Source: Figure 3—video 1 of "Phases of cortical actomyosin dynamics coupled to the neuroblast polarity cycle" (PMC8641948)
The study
The authors film neuroblasts (asymmetrically dividing neural stem cells) in brain explants from third-instar Drosophila larvae, imaging the whole cell volume rapidly to follow the cell cortex and the polarity protein aPKC, part of the Par complex, around mitosis.

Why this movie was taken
It is a drug experiment. Cytochalasin D (CytoD, 50 µM), which interferes with actin filaments, was added to the medium 2 min before the movie begins. Left panel: GFP-aPKC, expressed from its endogenous promoter. Middle: mRuby-Lifeact, an F-actin sensor driven by insc-GAL4 in neuroblasts and their progeny, so neighbouring cells may also be labelled. Right: merge, aPKC green, Lifeact magenta. Each frame is a maximum intensity projection of the front hemisphere of the cell, from optical sections 0.5 µm apart taken every 10–15 s. The clock (mm:ss, relative to nuclear envelope breakdown) runs from about -03:10 to 04:00. The apical and basal poles are not labelled in the frames seen; no scale bar is visible.

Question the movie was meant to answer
How do cortical actin and aPKC behave over time in a neuroblast exposed to CytoD?

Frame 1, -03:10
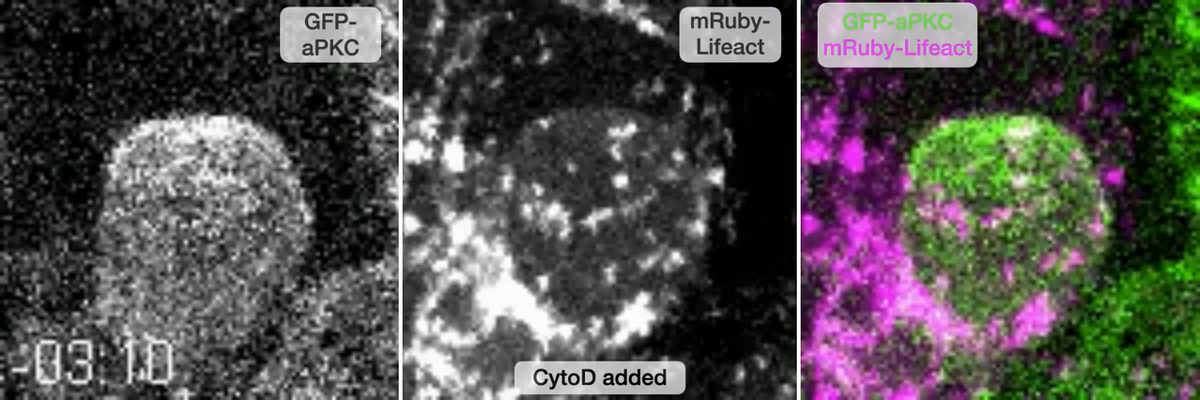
The cell is a larval brain neuroblast, a stem cell that divides asymmetrically to renew itself and produce a smaller, differentiating daughter. In earlier work on untreated neuroblasts, aPKC accumulates in patches on the apical cortex during prophase, and an actin-dependent cortical flow that starts about 90 s before nuclear envelope breakdown gathers them into a compact cap (PMC6524966). The kinase there excludes fate determinants such as Numb and Miranda, leaving them basal for the daughter. Cytochalasin D caps filament barbed ends and blocks their growth, so the experiment asks whether aPKC can still be gathered and held once the actin cortex is compromised.

About three minutes before nuclear envelope breakdown, the neuroblast is already polarized: GFP-aPKC is enriched over one end, probably the apical pole, but spread broadly and unevenly, with a dimmer signal through the rest of the cell. Lifeact lies in scattered bright clumps over a dim background, not in a continuous meshwork, which fits two minutes of drug action, though without a pre-drug frame some patchiness could be normal. Several clumps lie within the aPKC-rich area, and a broken strand arcs across the cell just below it. The strongly labelled cells crowding the opposite end are probably progeny, supporting that pole as basal; in this projection, their actin may overlap the neuroblast's own.

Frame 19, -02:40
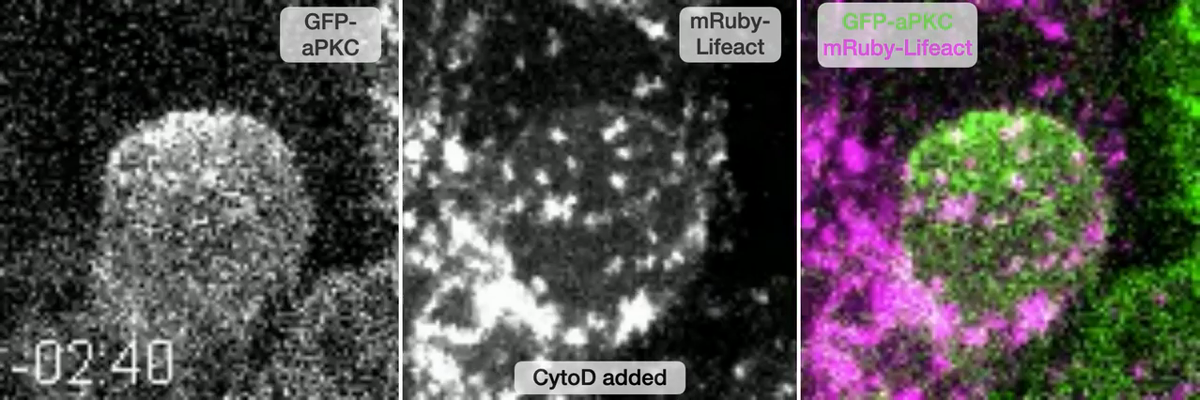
The neuroblast's cortical actin is probably breaking up further as the drug acts. A thin Lifeact strand that arced across the cell below the aPKC-rich area is still traceable at -03:00, but by -02:40 it has mostly given way to separate clumps, and several new foci have appeared over the apical side. With barbed ends capped, filaments that turn over cannot be replaced normally, and the remaining actin likely collapses into aggregates; some foci could instead have moved into the imaged hemisphere.

The foci show no shared movement toward the apical pole, and several hold their positions. In untreated neuroblasts the coordinated movement of aPKC patches starts only about 90 s before nuclear envelope breakdown (PMC6524966), so its absence here is not yet telling. GFP-aPKC remains broad and grainy, without tightening into a cap, although its apical rim brightens somewhat against the cytoplasm. Polarity therefore persists through this much actin disruption, and apical loading probably continues.

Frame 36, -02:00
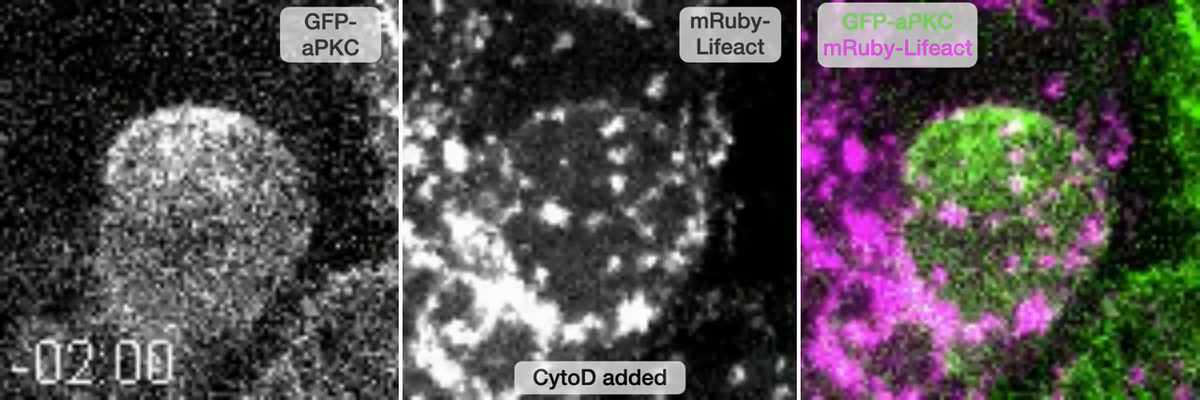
The neuroblast still seems to be building its apical aPKC domain while its actin is disrupted. Over these 40 seconds the apical rim of GFP-aPKC gains roughly a tenth relative to the cytoplasm, a small rise that continues the earlier one, although a surface turning more edge-on would also look brighter. The step down below the domain sharpens too, mainly because a central zone beneath it dims. aPKC normally stays out of the nucleus until the envelope breaks down (PMC6524966), so that zone is probably the nucleus showing through, not cleared basal cortex. The domain still spans the broad apical dome, so aPKC is probably being added from the cytoplasm rather than swept into a tighter cap. The apical surface has bulged outward by about 3% of the cell's width since the start, perhaps as mitotic rounding begins.

The actin continues to collapse locally. A ragged cluster of Lifeact just below the aPKC domain condenses into one compact clump that stays put, while several small foci nearby shrink or fade. This looks like filaments aggregating in place or being lost. The larger foci there barely move, with no shared apical drift.

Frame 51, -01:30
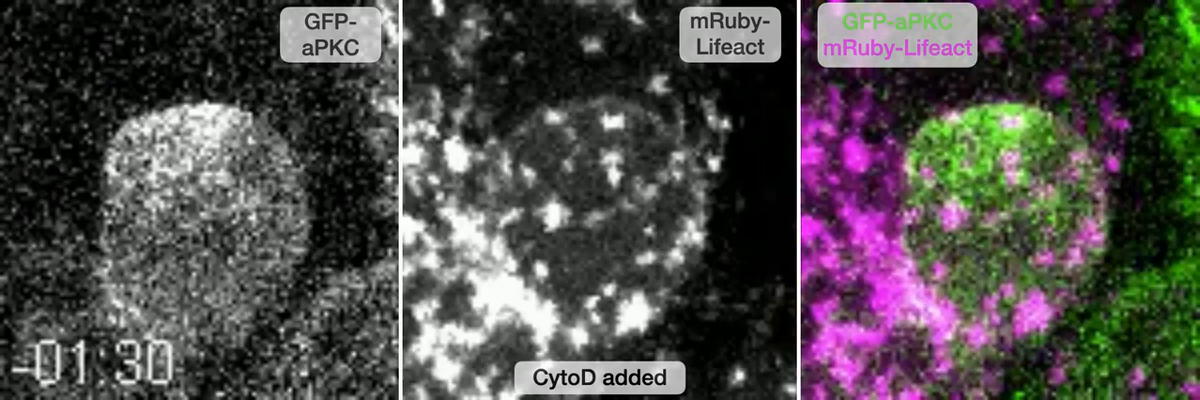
The neuroblast keeps its apical aPKC domain without gathering it further. GFP-aPKC still covers the broad apical dome in grainy patches. Its brightness fluctuates without a clear further gain, and its lower edge is no sharper than at -02:00. Retention at the membrane apparently needs less intact actin than gathering does, although untreated neuroblasts only begin gathering at about this time (PMC6524966), so this cell may not have reached the stage when gathering would show.

The actin is rearranging locally. Two neighbouring Lifeact foci within the aPKC domain draw together and join into one elongated clump, and a small focus nearby brightens, probably as filament fragments coalesce. The large clump below the domain stays put, so these short movements do not amount to an apical flow. A faint strand now runs beside that clump along the domain's lower side, suggesting that some filamentous actin survives there and that the strand's earlier breakup was incomplete.

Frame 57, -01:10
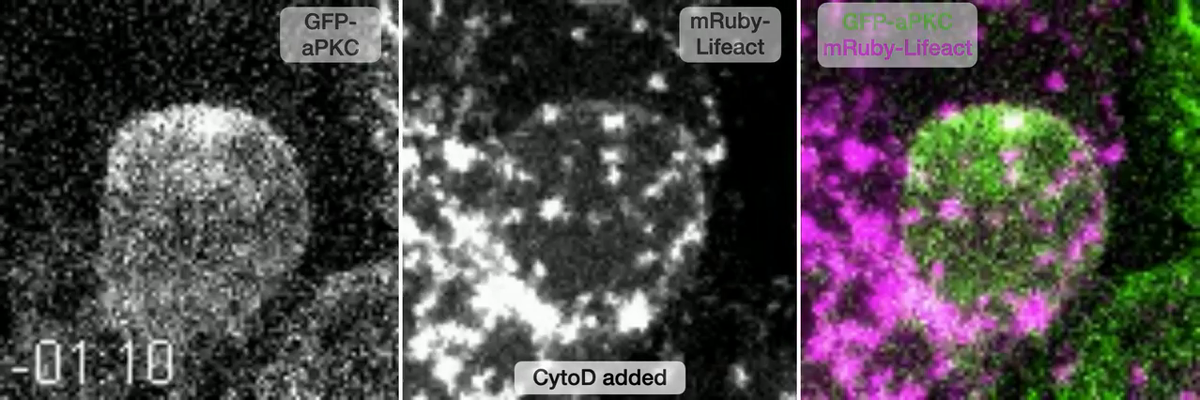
The neuroblast's remaining actin keeps rearranging in place, without organizing into a flow. The elongated Lifeact clump inside the aPKC domain separates again into two foci by -01:20 and stays that way, so the joining I described last time was a brief contact, not stable coalescence. The faint strand along the domain's lower side has broken into dim specks by -01:10, and the large clump beside it shrinks without moving. On one flank, scattered foci line up into a short oblique strand at -01:20 that thins by -01:10. Short filament bundles probably still form under the drug, but they neither last nor link up across the cortex.

GFP-aPKC remains apical and broad. It looks somewhat stronger near the apex, where it overlaps a stationary Lifeact focus, but the domain's lower edge has not clearly moved up. With no apical drift of actin to carry it, this is more likely local recruitment or noise than the start of a cap.

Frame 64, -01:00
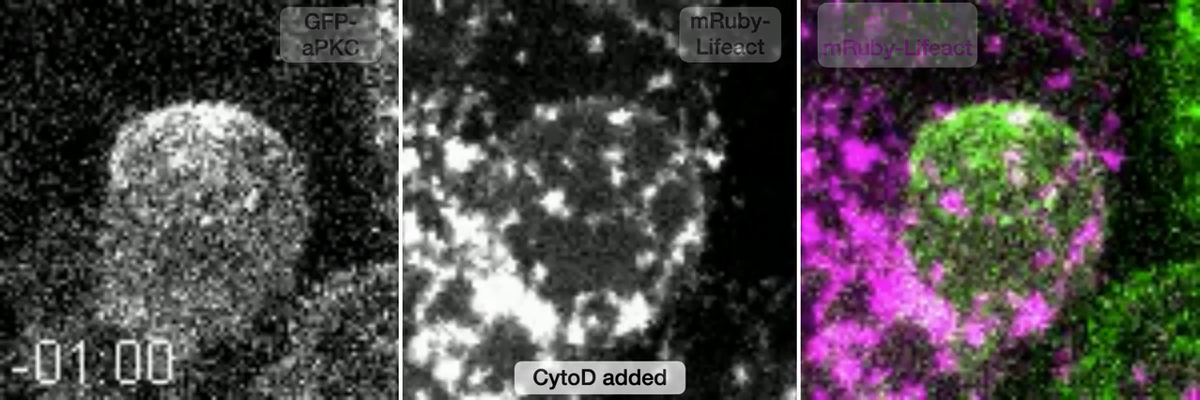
The neuroblast keeps aPKC on its apical cortex but still does not draw it into a tight cap. In this single 10-second step, GFP-aPKC changes little along the apical rim and one shoulder, while the domain's lower limit stays ragged and does not clearly rise toward the apex. A few small aPKC specks stand out below and beside the main domain. They may be membrane-bound clusters left outside it, although in a single noisy time point they could be chance fluctuations. If they persist without moving apically, that would support a failure of gathering.

Actin over the apical half stays fragmented: faint specks of the strand remain beside the large clump, which is almost in place, and the two foci within the domain are still separate. The clearest actin change is basal. Small Lifeact foci at the basal pole have linked into an arch facing the cell interior, next to the adjoining cells. Actin can therefore still be reorganized under the drug, either at the neuroblast's basal cortex or in progeny pressed against it; the projection does not separate the two. No continuous network is visible over the apical dome that could transmit a coordinated flow.

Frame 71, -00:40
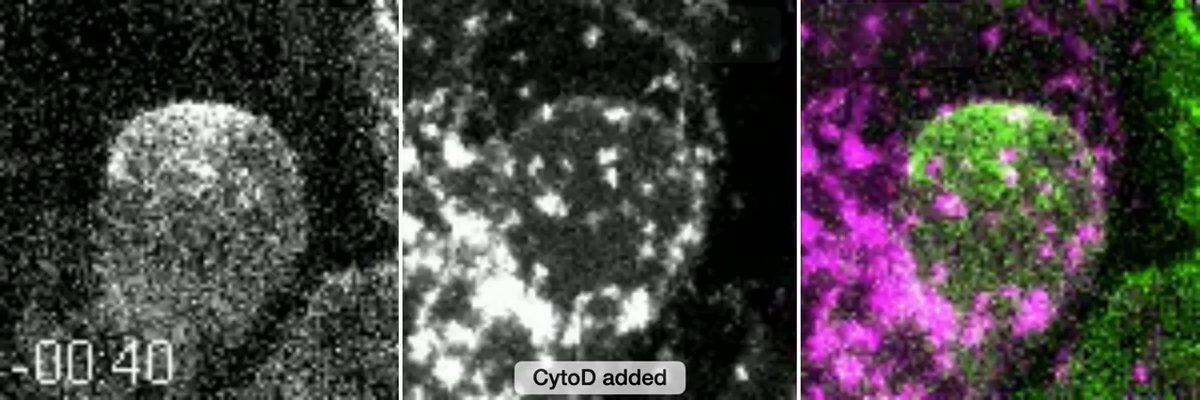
The neuroblast enters its last minute before nuclear envelope breakdown with aPKC still held apically but not gathered. GFP-aPKC stays strongest along the apical rim and one shoulder, and by -00:40 a ragged patch brightens within the domain. The domain still reaches well down from the apex, so this looks more like uneven recruitment or clustering on the membrane than compaction, though noise could contribute. The small aPKC specks I noted below and beside the domain at -01:00 are no longer distinct by -00:50, so they do not support clusters being left behind.

Over the apical half the actin remains in isolated aggregates. A dim Lifeact focus near the shoulder brightens at -00:50 and shifts slightly inward, then back by -00:40, the large clump below merely changes shape, and the paired foci stay near each other, suggesting local turnover or jostling. The basal arch of Lifeact persists and its crest edges slightly toward the cell centre. If this is a contractile or protrusive structure, its pull does not reach the apical foci.

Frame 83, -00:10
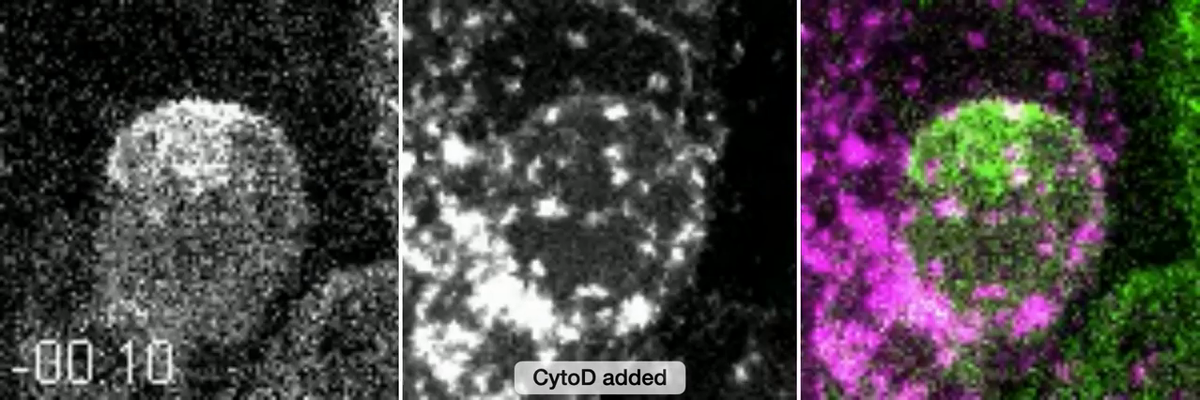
The neuroblast strengthens its apical aPKC domain just before nuclear envelope breakdown, even though its actin cortex is in pieces. GFP-aPKC fills in between the apical rim and the ragged patch seen at -00:40, rising by about a quarter over the dome relative to the cytoplasm, more than the earlier flickers. By -00:20 the domain has a distinct step down to the zone below it. Part of that step is probably the nucleus, which still excludes aPKC and lies beneath the domain. The domain's lower limit stays near the base of the old patch instead of rising toward the apex, which favours recruitment from the cytoplasm or local clustering over sweeping into a cap. At -00:10 the brightest aPKC lies over the middle of the dome and one shoulder, leaving the other shoulder dim.

The apical Lifeact focus, the pair inside the domain and the clump below all stay nearly in place as aPKC brightens, so no flow carries it. A few small specks appear beside that clump by -00:10 but form no continuous strand. At the basal pole the Lifeact arch stands out at -00:20 and is breaking into short bars by -00:10, while a thin Lifeact rim over the apical surface has become easier to trace since -01:00, so some cortical actin is probably accumulating there.

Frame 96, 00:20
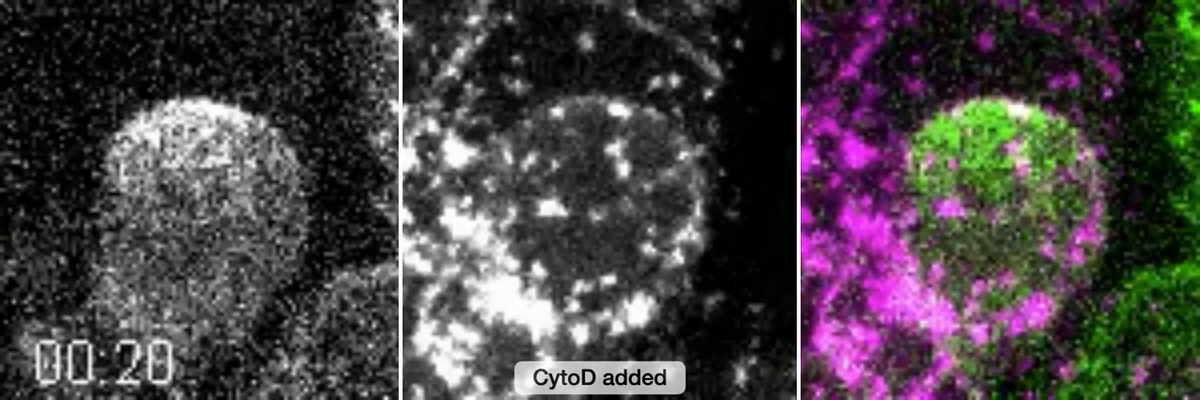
The neuroblast reaches the clock time of nuclear envelope breakdown without any abrupt change in polarity: aPKC stays on the apical dome. The concentrated GFP-aPKC patch seen at -00:10 loosens into grainier signal, and by 00:10 it covers the dome more evenly, including part of the dimmer shoulder, but its contrast with the zone below holds. That dim zone is only beginning to fill at 00:20, so most of the nuclear region still lacks aPKC. By 00:20 the brightest aPKC lies along the apical rim and just below it, and the domain remains broad. In an untreated neuroblast of the same study, aPKC is by now already concentrated into a small apical patch.

The actin offers no obvious engine for compaction. The Lifeact foci at the apex, the pair inside the domain and the clump below nearly keep their positions, while the dim specks beside that clump partly fade. The basal arch has come apart into a row of separate foci, so that structure does not last either.

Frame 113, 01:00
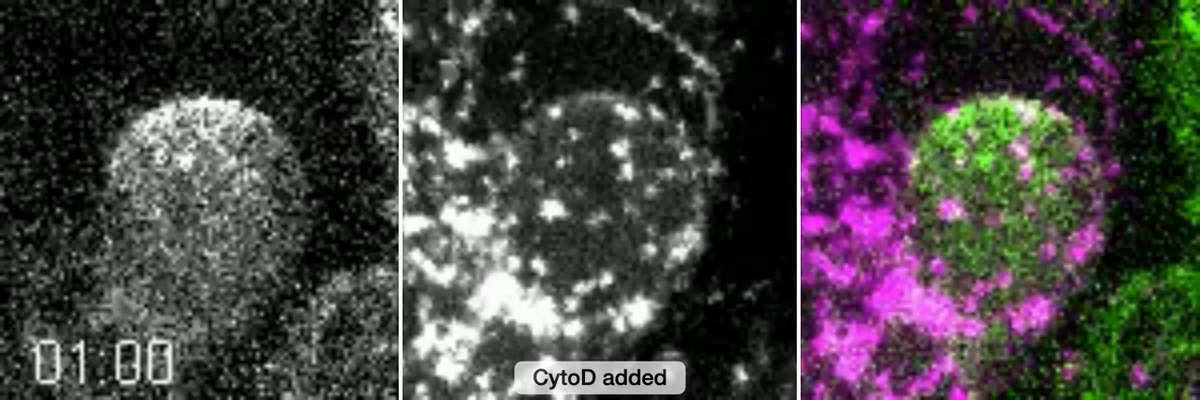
The neuroblast's nuclear envelope opens to cytoplasmic aPKC in this interval. The dim central zone below the apical domain brightens by nearly half from 00:20 to 01:00, while the surrounding cytoplasm dims, turning it from the darkest to the brightest part of the cell body. In earlier work, aPKC entering the nucleus is the mark of envelope breakdown (PMC6524966). This fill blurs the lower limit of the cortical domain, so the softer edge should not be read as aPKC spreading basally. On the apical membrane GFP-aPKC remains strong along the rim and fades raggedly down the dome, still not gathered into a compact cap. Two small bright aPKC specks appear on one side of the dome at 01:00, but with only one time point they could be brief clusters or noise.

The neuroblast's coarse actin stays fragmented: the pair within the domain and the clump below stay nearly in place, the clump merely changing shape. The thin Lifeact rim over the apical surface persists, about twice as bright as the area just inside it, so cortical actin is not wholly lost. Another thin Lifeact line beyond the apical surface lies outside this cell, probably at a neighbour's edge.

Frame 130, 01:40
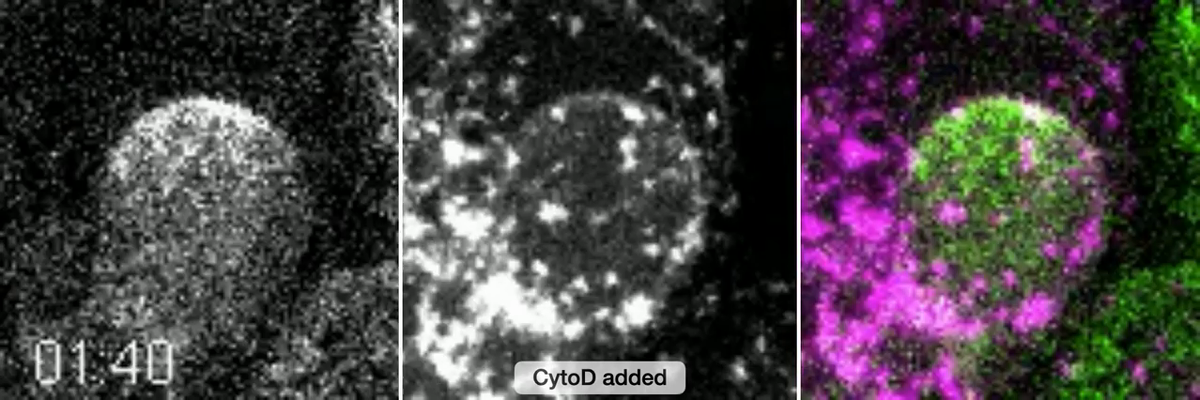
The neuroblast goes deeper into prometaphase with aPKC still anchored apically and still not gathered. GFP-aPKC looks more even and grainy at 01:10, then the apical rim and adjoining dome stand out again by 01:20 and stay the strongest region through 01:40. The dip is no larger than earlier flicker. The signal still trails raggedly down one shoulder, with no steady rise of its lower limit, and the aPKC that entered the nuclear region keeps the centre of the cell brighter than its edges. The two specks from 01:00 do not persist as distinct features, so they were noise or brief clusters.

The neuroblast's actin still drives no gathering. The Lifeact focus beside the apex becomes brighter and broader by 01:40 and begins to slip sideways, away from the apex; the pair below it looks more like one elongated clump, though they have joined and parted before, and the large clump stays fixed. The row of basal foci, in contrast, continues to creep toward the cell centre. Actin is thus moving in different ways in different places, not as one apical flow. A faint Lifeact rim still outlines the apical surface, but evidently without compacting aPKC.

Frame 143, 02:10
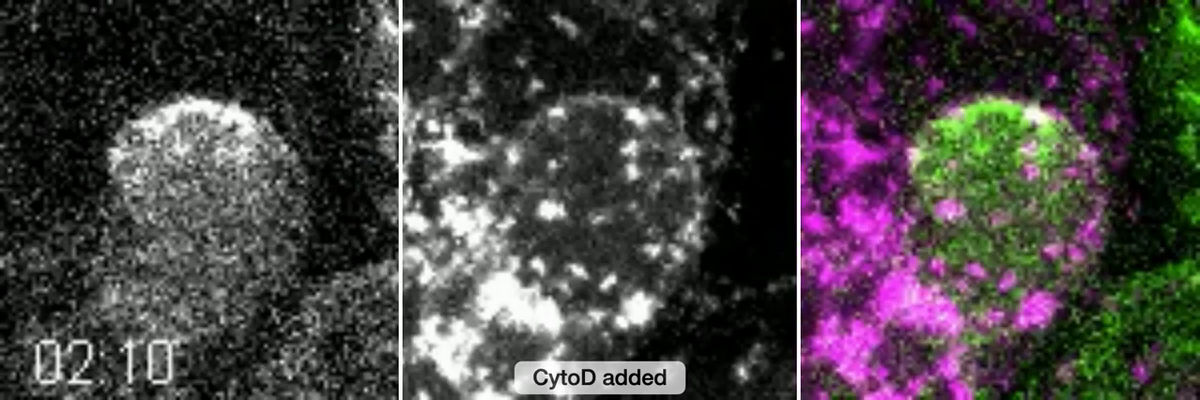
The neuroblast keeps aPKC on its apical membrane as prometaphase continues, with the strongest GFP-aPKC now along the rim and one shoulder. Grainy signal still reaches well down the dome, its lower limit does not rise steadily, and the contrast with the rest of the cell stays within earlier flicker. This probably reflects continued membrane binding with little sideways transport. In an untreated neuroblast of the same study, aPKC is by this time a small, sharply bounded cap. The cell stays round, with no sign of anaphase elongation.

The actin still gives no sign of a cell-wide apical flow. The clump below the domain stays in place, and the elongated clump within the domain resolves again into separate foci, so its apparent merging at 01:40 was another brief contact. The row of small basal foci moves further toward the cell centre, either basal cortex being drawn in or progeny edging over it. A small Lifeact ring appears just outside the neuroblast's flank at 02:00 and is fainter but still visible at 02:10. It is probably a neighbour's protrusion or bleb and says little about this cell's cortex.

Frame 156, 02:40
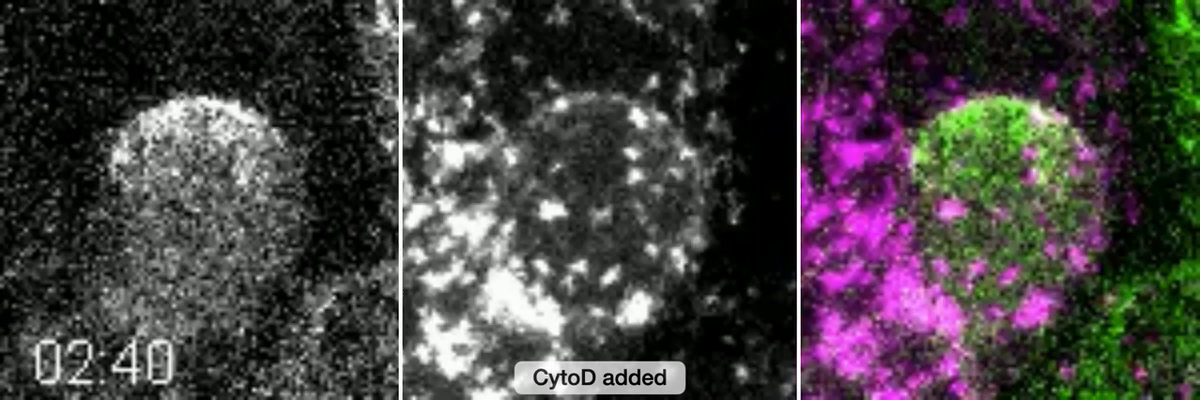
The neuroblast's polarity stays in a steady state: aPKC remains bound over the apical dome, neither gathered into a cap nor lost to the basal half. GFP-aPKC is most even over the dome at 02:20, then the rim stands out again by 02:30 and one shoulder brightens at 02:40. The lower limit stays ragged throughout. Nearly six minutes into the movie, this persistence suggests that apical retention relies on membrane binding or other contacts that do not need an intact actin network. Some cortical actin does remain, as a faint Lifeact rim along the apical surface. In earlier work with latrunculin, which removes actin more fully, cortical aPKC spread basally soon after nuclear envelope breakdown (PMC6524966), so this residue may matter.

The neuroblast's clump below the domain and the pair within it barely move, while the focus that began beside the apex now lies partway down the shoulder, moving away from the pole. The basal row continues its slow creep in the apical direction. These unlike movements again argue against one cortical flow. The cell remains round, with no anaphase elongation. The small ring beside its flank breaks up by 02:30, fitting a transient structure of a neighbour.

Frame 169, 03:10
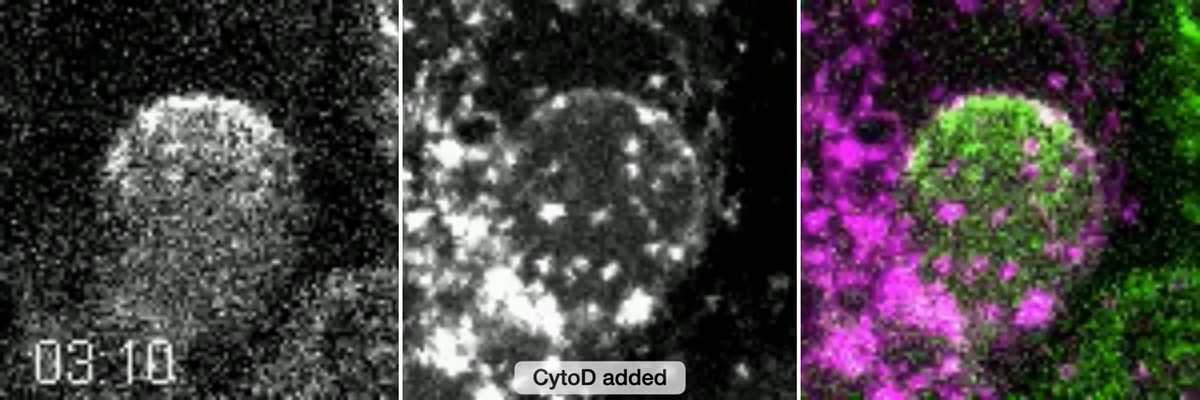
The neuroblast still retains aPKC on its apical membrane without compacting it, and little has changed over these 30 seconds. GFP-aPKC makes the apical rim stand out at 03:00 and again at 03:10, when it extends down both shoulders, while grainy signal still covers the dome below. In a hemisphere projection, membrane seen edge-on naturally looks brighter, so a strong rim alone does not show that aPKC has moved toward the apex.

The neuroblast's faint Lifeact rim is easier to trace by 03:10, running from the apical surface down one flank. Some thin cortical actin therefore probably survives the drug, although part of the flank signal could belong to adjoining cells. The clump below the domain and the pair within it stay nearly in place, so this residual layer is evidently not flowing apically there, even as the row of basal foci inches on toward the cell centre. More than three minutes after nuclear envelope breakdown, the cell remains round, with no anaphase elongation or furrow.

